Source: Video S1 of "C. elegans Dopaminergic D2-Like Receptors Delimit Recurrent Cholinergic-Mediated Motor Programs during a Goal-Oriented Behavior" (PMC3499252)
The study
The authors use drugs, mutants, behaviour, calcium imaging and optogenetics to ask how dopamine acts on the circuits a male uses in mating, including attempts to insert his copulatory spicules at the hermaphrodite vulva.

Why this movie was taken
It records dopamine neurons in a freely moving adult virgin male with a paralysed hermaphrodite. The dat-1 promoter drives G-CaMP3 (calcium sensor, left panel, 'Green channel') and mDsRed (calcium-independent reference, right panel, 'Red channel') in all dopamine neurons. The ray neurons Rn5A, Rn7A and Rn9A are the most posterior labelled cells, in the male tail. The strain is probably the pha-1; lite-1 line rgEx517; the caption does not say. The paralysed mates are described as carrying mDsRed too (unc-103E promoter), so red signal may not all be the male's. Both panels show the same field simultaneously in pseudocolour (blue baseline, red maximum); arrows mark the vulva. About 30 frames per second were recorded; the clock appears to read minutes:seconds. The stage and focus were adjusted by hand, so movement can alter brightness. No scale bar.

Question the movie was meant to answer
Does calcium signal in the male's dopamine ray neurons change during mating, and if so, when and at what tail position relative to the vulva?

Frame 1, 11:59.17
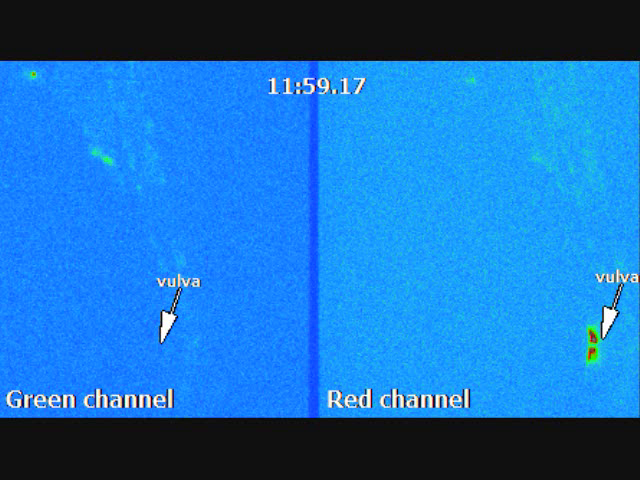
The system is a pair of mating worms: a male searching with his tail and a paralysed hermaphrodite. During mating, a male normally presses his tail against his mate, backs along her body, stops at the vulva and prods it with his spicules. Sensory rays in the tail report contact, and rays 5, 7 and 9 on each side contain a dopaminergic A-type neuron. Dopamine from these cells could tune the circuits that drive prodding. Calcium entering an active neuron would brighten G-CaMP3 but not mDsRed, so a rise in G-CaMP3 alone would point to activity, whereas a rise in both would suggest movement or refocusing.

At this moment the male's tail is not evidently at the vulva. The two intense mDsRed bodies beside the vulva have no G-CaMP3 counterpart, so they are probably the hermaphrodite's own labelled vulval cells. Well away from them, a small bright spot and a short double spot show in the G-CaMP3 channel, with only faint matches in mDsRed. These could be male neurons or autofluorescence, as the diffuse streaks nearby probably are. I cannot yet assign any signal to Rn5A, Rn7A or Rn9A, so this frame gives no reliable measure of their resting calcium, only a view of the vulva before recognisable tail contact.

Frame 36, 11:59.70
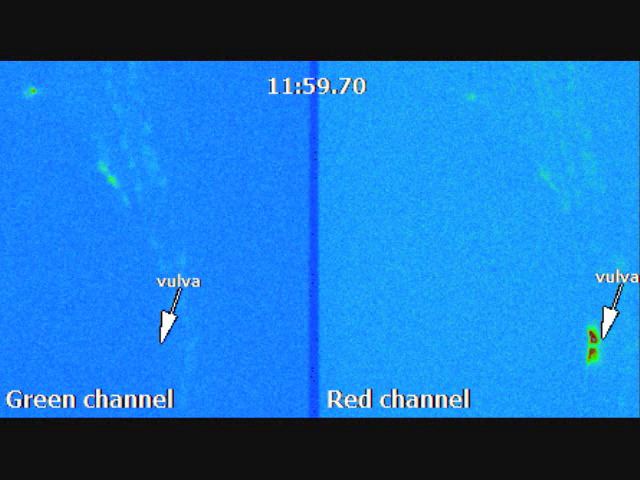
The male is probably sliding his tail along his mate toward the vulva. Over about half a second, the small spot and the double spot shift together in that direction in both channels, slowly at first and faster in the second half, while the mDsRed-bright vulval cells stay put. Stage movement would have carried those cells along, so the spots probably belong to the male. The double spot also swings to a steeper angle, as expected if his tail is bending or rolling as it moves. Most of the diffuse streaks hold their place, consistent with autofluorescence in the paralysed mate, probably her gut.

Motion alone cannot separate ray neurons from autofluorescence in the male's tail, but paired spots that stay brighter in G-CaMP3 than in mDsRed make dopamine neurons plausible. I see no clear rise in G-CaMP3 relative to mDsRed, so this approach, still well short of the vulva, comes without a detectable calcium response.

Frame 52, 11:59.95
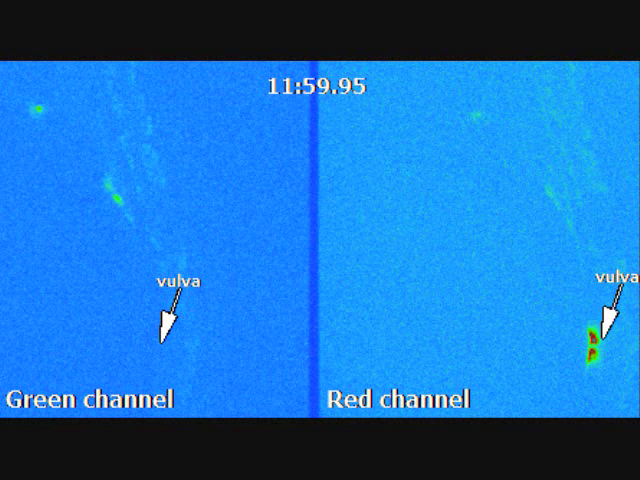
The male probably keeps sliding his tail steadily toward the vulva. Over this quarter-second the small spot and the double spot travel almost the same distance in the same direction in both channels, while the mDsRed-bright vulval cells stay fixed. Their spacing hardly changes and the double spot steepens only slightly, so the male region carrying them now moves with less bending or rolling than before. A faint streak just ahead of the double spot advances with it, so it is probably part of the male too, perhaps a neuronal process or autofluorescent tail tissue; not all the streaks are the mate's gut.

The double spot is still farther from the vulva than it is from the small spot. If he is backing up, its leading position suits posterior ray neurons, but I cannot name them. G-CaMP3 shows no sustained rise relative to mDsRed, so continued sliding evokes no detectable calcium response here.

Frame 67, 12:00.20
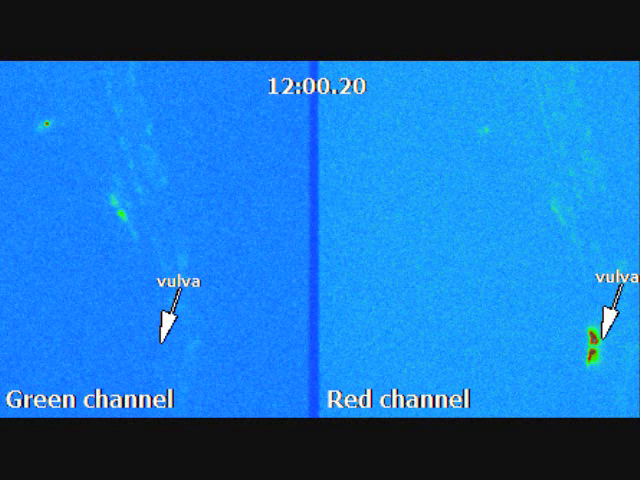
The male probably continues the same smooth slide toward the vulva, with no sign yet of stopping or prodding. Over this quarter-second the small spot, the double spot and the faint streak ahead of it advance by nearly equal amounts, while the mate's vulval cells stay still. The spots draw only slightly closer together, so this part of his body is bending little.

The small spot ends with a brighter G-CaMP3 centre, but its mDsRed counterpart also becomes more compact, so a sharper focus explains this better than calcium entry. Within the double spot, G-CaMP3 is stronger in the half nearer the vulva, whereas mDsRed seems stronger in the other half. That imbalance was already present before, so it could reflect different resting calcium, sensor expression or autofluorescence, but not a new response. Sliding at this distance from the vulva still evokes no clear calcium rise.

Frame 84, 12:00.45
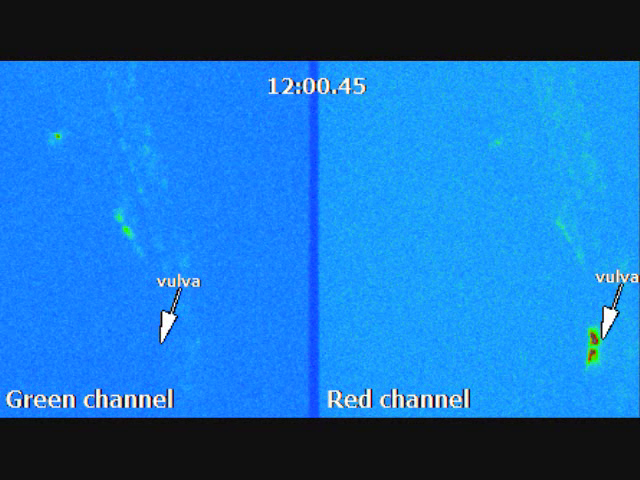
The male probably keeps backing his tail toward the vulva at a steady pace, with no sign of stopping or prodding. The double spot advances largely along the line of the mate's autofluorescent streaks, as expected of a tail held against her body, while the small spot moves about as far but swings inward toward that line. Because their spacing hardly changes, the male region carrying them is probably turning slightly as it slides, rather than shortening or bending sharply.

The streak ahead of the double spot now looks in mDsRed like a thin line ending in a small bead, with only a weak G-CaMP3 match. A labelled neuronal process in the male's tail could produce this, but autofluorescent tail tissue remains possible, and its sharper outline probably reflects focus. G-CaMP3 in the two brighter spots only flickers, so the tail's continued advance, still short of the vulva, brings no detectable calcium rise.

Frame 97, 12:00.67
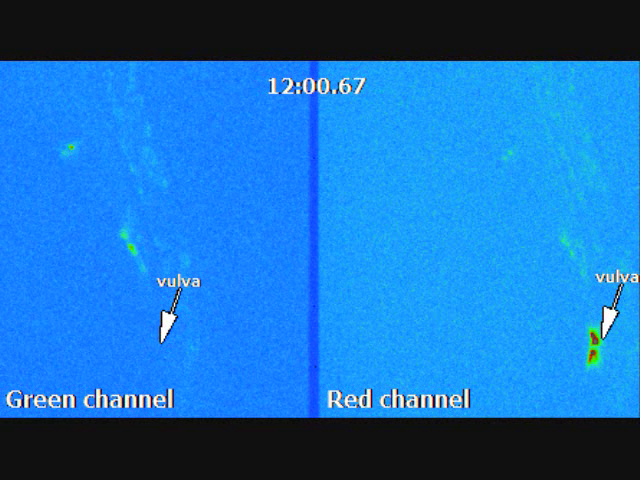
The male probably continues backing smoothly toward the vulva, with his body held in a bow. The small spot moves inward toward the mate while the double spot moves mostly along her, yet both cover about the same distance and stay equally far apart. A curved body sliding lengthwise along its own arc would produce this, although the slight whole-body turn I suggested earlier remains possible. The double spot is now closer to the vulva than to the small spot, but his tail still shows no stop or prodding.

The small spot's dim partner, already a faint shoulder beside it, separates more clearly in both channels. A slight roll or change in focus is probably turning a close pair into view, either two parts of one structure or two neighbouring labelled cells. Both halves of the double spot are a little brighter in G-CaMP3 than in the previous interval, but their mDsRed rises by at least as large a proportion, which favours focus or tilt over calcium entry. The approach still brings no separable calcium rise.

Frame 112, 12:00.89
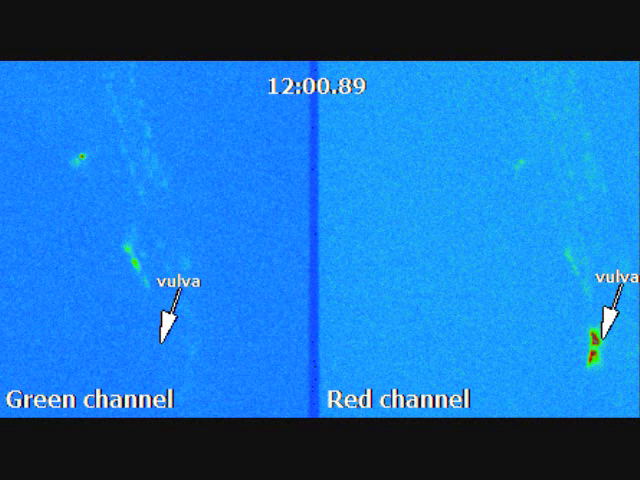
The male probably continues backing toward the vulva along the same curved path, without pausing or prodding. The small spot again moves inward toward his mate while the double spot advances mostly along her, and their spacing barely changes. This fits the bowed body I proposed, and the streak ahead of the double spot still leads, now close to the vulval cells.

G-CaMP3 does not fall in the double spot: both halves are on average slightly brighter than in the previous interval, and mDsRed has brightened by a similar proportion. That parallel gain suggests that the tail is coming into better focus or rolling slightly, rather than that calcium is entering the cells. The small spot also brightens modestly in both channels together. Because mDsRed is barely above background in these structures, a small calcium change could go unseen, but the nearing vulva evokes no rise that G-CaMP3 shows alone.

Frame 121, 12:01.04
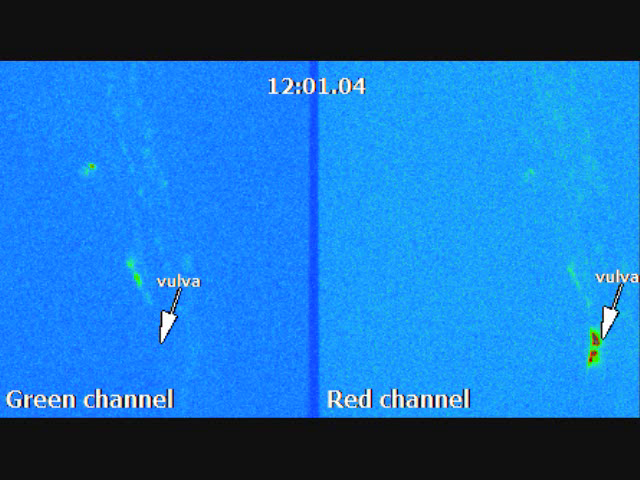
The male now speeds up as he backs toward the vulva, moving roughly 40% faster by the end of this interval than at its start. He keeps to the same arc: the double spot slides mostly along his mate, the small spot moves nearly as far but swings inward toward her, and their spacing barely changes. Quickening here suggests that his tail has not yet sensed the vulva strongly enough to brake. The faint streak ahead of the double spot keeps pace and is now only about one double-spot length from the vulval cells. If it belongs to his tail, the tissue ahead of the bright spots is nearly there.

In the double spot, G-CaMP3 stays stronger in the half nearer the vulva and holds level in both halves, as does mDsRed. The small spot flickers without a lasting change. Coming this close to the vulva, even at rising speed, is therefore still not accompanied by a detectable calcium rise.

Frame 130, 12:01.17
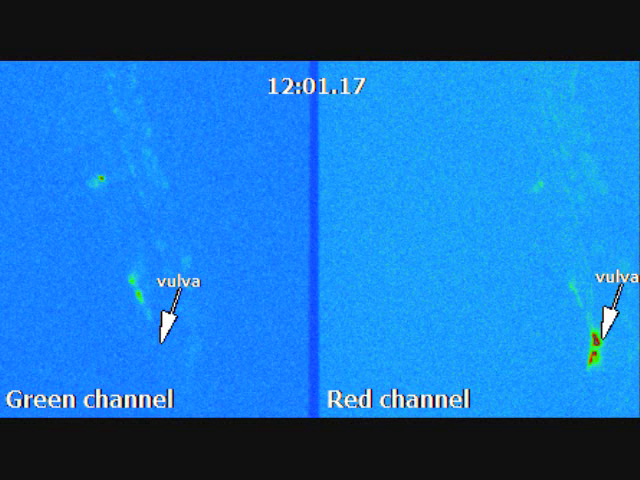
The male reaches the highest speed of his approach so far, about nine double-spot spacings per second, and only begins to ease off at the end of this interval. The small spot and the double spot cover similar distances, the small one swinging inward and the double one moving mostly along the mate. Their spacing grows only slightly and the double spot's tilt hardly changes, so this part of his body shows little bending or rolling. The faint streak's leading bead is now almost at the mDsRed-bright vulval cells. If it belongs to his tail, the tissue ahead of the bright spots is reaching the vulval region, although closeness in this view does not prove contact.

G-CaMP3 in both halves of the double spot stays within its recent flicker, and mDsRed is also level. The small spot likewise gains nothing relative to the reference. Fast arrival near the vulva, before any stop, still brings no detectable calcium rise.

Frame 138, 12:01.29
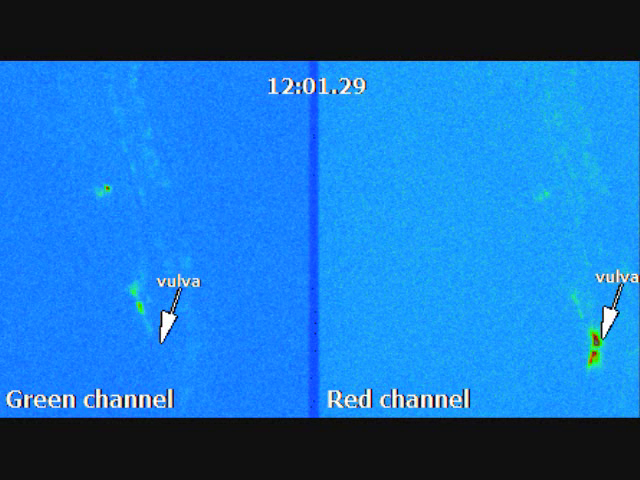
The male begins to slow while still backing toward the vulva, losing about a fifth of his speed in this short interval. The double spot advances mostly along the mate and the small spot swings inward toward her, while their spacing holds. The faint streak ahead of the double spot now runs up to the edge of the mate's vulval cells, where their strong mDsRed hides its leading bead. If the streak belongs to his tail, its tip is level with the vulva or overlapping it in this view, so contact at the tail tip could be what starts the slowing; nothing here shows that contact directly. The bright double spot, the better candidate for neurons, is still short of the vulva.

The small spot's dim partner is clearest in mDsRed, so a slight roll or focus change is probably showing this pair to better effect. Both halves of the double spot gain a little G-CaMP3, within earlier flicker. Reaching the vulval edge still evokes no detectable calcium rise.

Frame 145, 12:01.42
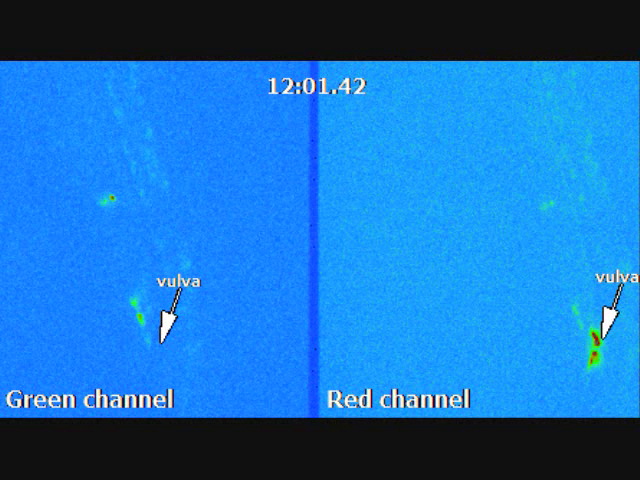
The male probably keeps backing at about the same speed along his curved path, with no stop or prodding even as the leading part of his tail draws level with the vulval cells. The small spot still swings inward toward his mate, but the double spot now moves straight ahead, slightly off the line of her body. Their spacing holds while the line between them turns, as expected of a bowed body following its own arc. The faint streak ahead of the double spot now ends beside the mate's vulval cells in G-CaMP3, so if it is his tail it may be passing alongside the vulva rather than over it. Position in this flat view cannot show whether his sensory rays touch it.

The double spot's halves separate more clearly in G-CaMP3, while its mDsRed match also becomes more compact, so focus or a slight roll is the likelier cause. The small spot's centre only flickers. Drawing level with the vulva still brings no detectable calcium rise.

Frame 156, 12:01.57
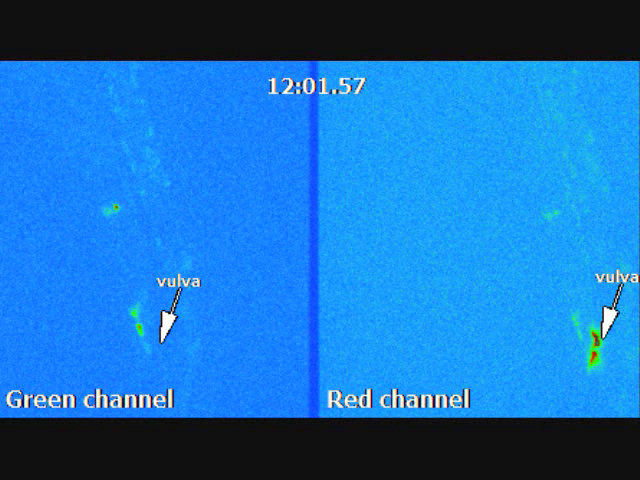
The male keeps slowing as the double spot arrives at the vulva; he is now moving at about half his top speed. Its leading half has drawn level with the near end of the mate's mDsRed-bright vulval cells, just to one side of them, so if these are ray neurons, their position now suits vulval contact, though this flat view cannot prove it. The double spot still moves straight ahead, slightly off the line of her body, while the small spot swings inward at an unchanged distance, continuing the bowed path. His tail shows no stop or repeated back-and-forth movement that would suggest prodding.

The leading half's G-CaMP3 is slightly brighter than in the previous interval while its mDsRed stays level, but the gain is no larger than the frame-to-frame spread. The trailing half brightens in both channels, which focus or a slight roll would explain. Arrival beside the vulva, while still moving, brings at most a marginal calcium change.

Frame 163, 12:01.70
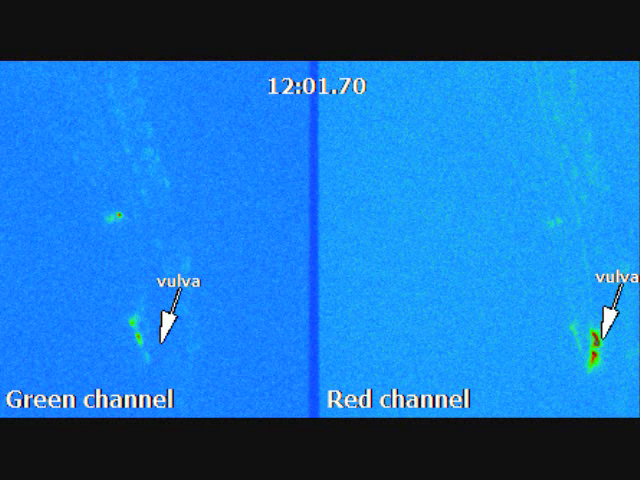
The male is still backing along his arc, at about half his top speed, and the double spot is coming alongside the vulval cells. Its leading half has moved from the near end of the mate's mDsRed-bright vulval cells to about level with the first of them, while the faint streak ahead extends alongside the second. The lateral gap to these cells does not close, and the small spot follows at an unchanged distance. If the double spot marks ray neurons, they are now level with the vulva. His tail makes no back-and-forth movement and has not yet stopped, so these frames alone cannot say whether he has recognised the vulva.

G-CaMP3 in the double spot holds level in both halves, while mDsRed sharpens along thin lines in the mate and is slightly stronger in the leading half, suggesting another focus change. Moving alongside the vulva still brings no clear calcium rise.

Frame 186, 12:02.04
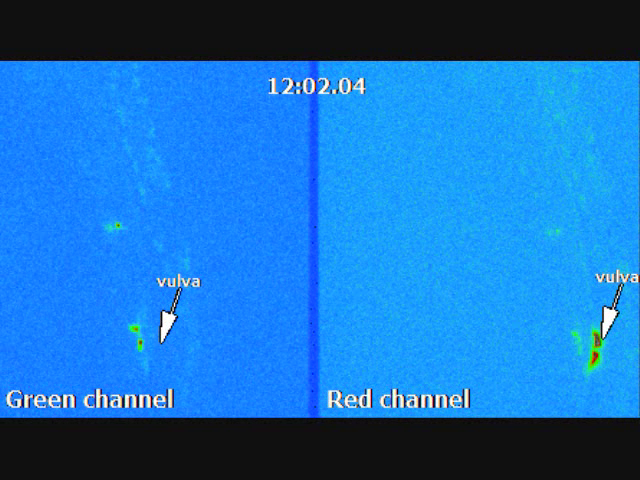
The male brakes sharply at the vulva, dropping from about four double-spot spacings per second to less than one, with most of the loss in the first fifth of a second. The leading half of the double spot comes to rest level with the gap between the mate's two mDsRed-bright vulval cells, probably close to the vulval opening. The small spot keeps advancing and closes some of the distance, so the body behind the braked tail is probably bending or compressing. In other males, hook neurons beside the cloaca are needed for a normal stop at the vulva (PMC9802279), and prodding follows; no back-and-forth movement is visible here.

The double spot's trailing half widens sideways and brightens steeply in both channels, so the tail is probably rolling and bringing another labelled part into view. Its leading half also brightens in G-CaMP3, but there mDsRed does not rise and the small spot shows no matching gain. This is the first change that looks like calcium entry, and it comes as the tail stops.

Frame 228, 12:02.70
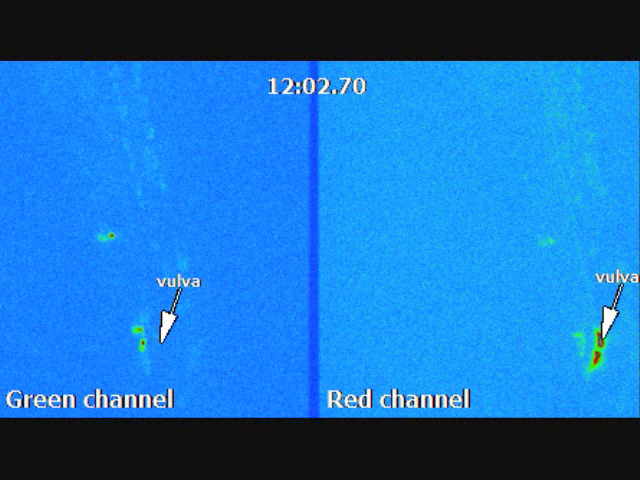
The male has stopped his tail at the vulva while the body behind it is still settling, and the probable ray neurons hold a raised calcium signal. Over two-thirds of a second, the double spot stays beside the mate's vulval cells, and both drift slightly the same way. The small spot keeps approaching at a declining rate, now moving outward from the mate instead of inward, so simple sliding along an arc no longer explains the movement; the male is probably bowing the region behind his tail. No rhythmic tail movement is evident, and the spicules that would prod are unlabelled.

G-CaMP3 in the double spot's leading half climbs to its highest level so far early in this interval, about a quarter brighter on the display scale than just before he braked, then settles slightly lower. Its mDsRed stays level, so focus alone does not explain the rise. The trailing half holds its gain in both channels and remains ambiguous. The small spot regains its earlier brightness in both channels together, as refocusing would produce.

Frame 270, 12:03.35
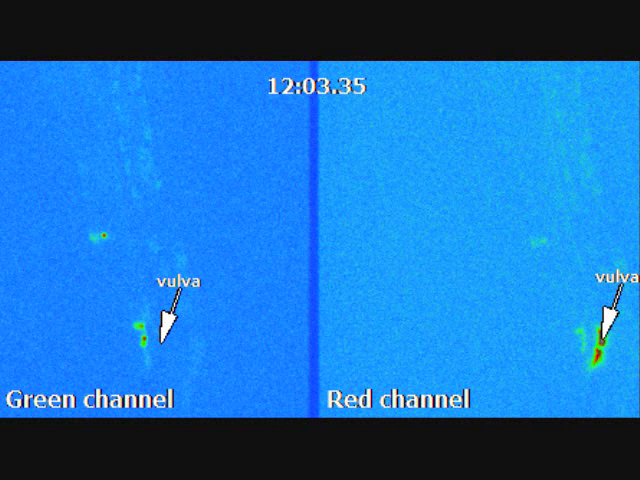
The male is probably holding his tail at the vulva while the body behind it swings outward in a gentle bend. Over about two-thirds of a second, the small spot moves steadily away from the mate's midline, but its distance from the double spot stays the same. The compression I proposed as he stopped has therefore ended, and the region now pivots about the held tail.

The double spot and the mate's vulval cells creep back a short way toward the small spot, the tail slightly farther than the cells, while her autofluorescent streaks shift outward with the small spot. Since the regions move differently, stage drift alone cannot explain this. The male is probably pressed against her closely enough to flex her paralysed body. No rhythmic tail movement shows, although prodding by the unlabelled spicules could go unseen.

G-CaMP3 in the leading half remains well above its level during the approach, while mDsRed there is nearly unchanged. The probable calcium rise that began with braking therefore lasts while the tail holds its place, rather than fading as a brief flash.

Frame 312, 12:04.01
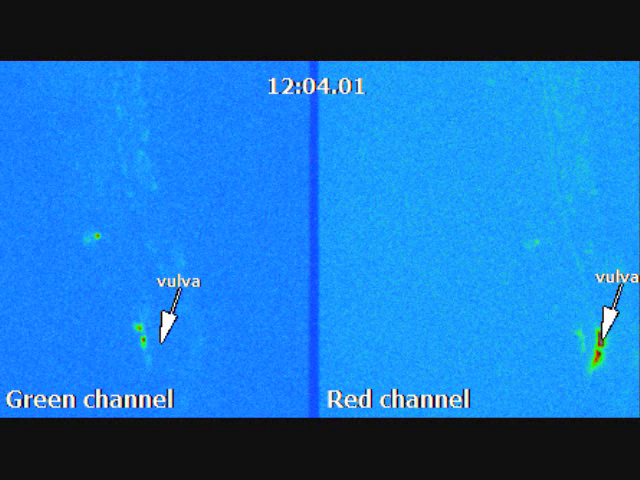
The male keeps his tail at the vulva while the bend behind it opens outward a little more. The small spot drifts farther from the mate's midline, and her autofluorescent streaks shift the same way by a smaller amount, as expected of a body still settling around an anchored tail and flexing his mate slightly. The tail slips back by a small fraction of the double spot's length and then, near the end, moves forward again. He may be adjusting his position over the vulva, but one slow slip and return is not rhythmic prodding. In other males, sensory organs just behind the cloaca help keep the vulva from being lost (PMC9802279); they cannot be seen here.

The double spot's trailing half narrows in both channels, so the tail is probably rolling back from its earlier tilt, and its G-CaMP3 eases slightly. The leading half stays bright, with mDsRed unchanged. If these are ray neurons, their raised calcium signal continues while he holds position.

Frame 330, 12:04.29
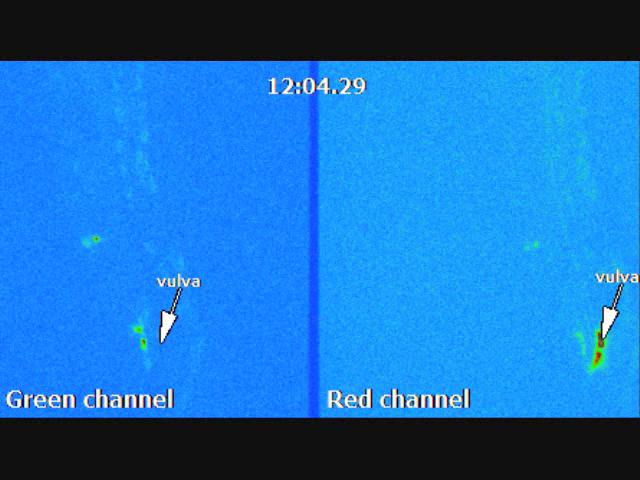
The male keeps his tail held at the vulva, and the outward swing of the body behind it has nearly stopped. Over about a quarter-second, the tail finishes a small forward movement, by a little more than the mate's vulval cells move, and comes to rest with the leading half of the double spot again level with the gap between those cells. The small spot moves forward with it, so the male is probably making a last small adjustment of posture, although slight stage drift could contribute. No rhythmic tail movement suggests prodding.

G-CaMP3 in the leading half has eased by about a tenth from its peak soon after the stop but is still brighter than during the approach, while its mDsRed has stayed level. The trailing half also eases a little. If these are ray neurons, more than two seconds beside the vulva have kept their calcium signal raised, with only a slow decline. Whether position itself or unseen prodding sustains it cannot be told here.

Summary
In mating, a male worm backs his tail along his mate, stops at the vulva and prods it with his spicules. Other work shows that dopamine signalling through the ray neurons helps restrict prodding to the vulva (PMC4103683). From 11:59.17 to about 12:01.70 the male's labelled structures, a double spot and a small pair farther from the vulva, slid toward the mate's mDsRed-bright vulval cells at nearly constant spacing, as expected of a curved body backing along its own path. He was fastest near 12:01.1, had slowed to half that speed by 12:01.57, and braked sharply between 12:01.70 and 12:02.04. The leading half of the double spot, which probably marks posterior ray neurons, stopped level with the gap between the vulval cells. The tail stayed there to 12:04.29 while the body behind it swung outward. No rhythmic tail movement was visible, and the spicules were unlabelled.

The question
This movie answers it partly. In the double spot's leading half, G-CaMP3 brightened slowly during the approach, but mDsRed rose with it until about 12:00.9, so much of that gain is probably focus or tilt. As the tail braked, G-CaMP3 rose again, by about a quarter on the display scale, peaked near 12:02.3 and stayed above the approach level to the end, while mDsRed there stayed level. The small pair showed no matching sustained gain. This suggests a modest, lasting calcium rise tied to stopping with the tail at the vulva. The trailing half brightened at the same moment in both channels as it widened, so tail roll confounds it. In the companion Video S2, stimulating spicule neurons brightens G-CaMP3 in the labelled Ray 7A without a rise in its mDsRed, so a ray neuron can respond in this way. The evidence is limited: this is one male and one stop, the display scale is uncalibrated, and mDsRed is faint. Neither individual Rn cells nor prodding can be identified.

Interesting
1. The mate's vulval cells remain two separate bodies, but they shift by about a third of the double spot's spacing over the movie and the one farther from the approaching male lengthens as his tail arrives (about 12:01 to 12:02). The male may press on or drag her vulval tissue, or her muscle may change shape, but focus and stage drift could contribute. Confidence is low. Imaging several depths with a membrane label, with and without a male, would test this.

2. The small spot is a close pair well away from the tail tip, already hinted at early and clearly separated by about 12:00.67. The two could be the PDE dopamine neurons of the posterior body, a cell type labelled by dat-1 in hermaphrodites (PMC5765345), giving an internal comparison for the ray neurons. Confidence is low, since autofluorescence remains possible. A PDE-specific marker, cell ablation and unlabelled males would test this.

3. While the tail holds, the male's body bends outward and the mate's autofluorescent streaks shift the same way by a smaller amount, while her vulval cells do not follow (12:02.04 to 12:04.29). He probably grips or presses her firmly enough to flex her. Confidence is moderate for coupled movement, low for its cause. Bright-field tracking of both outlines, with males lacking cloacal sensory neurons, would test this.

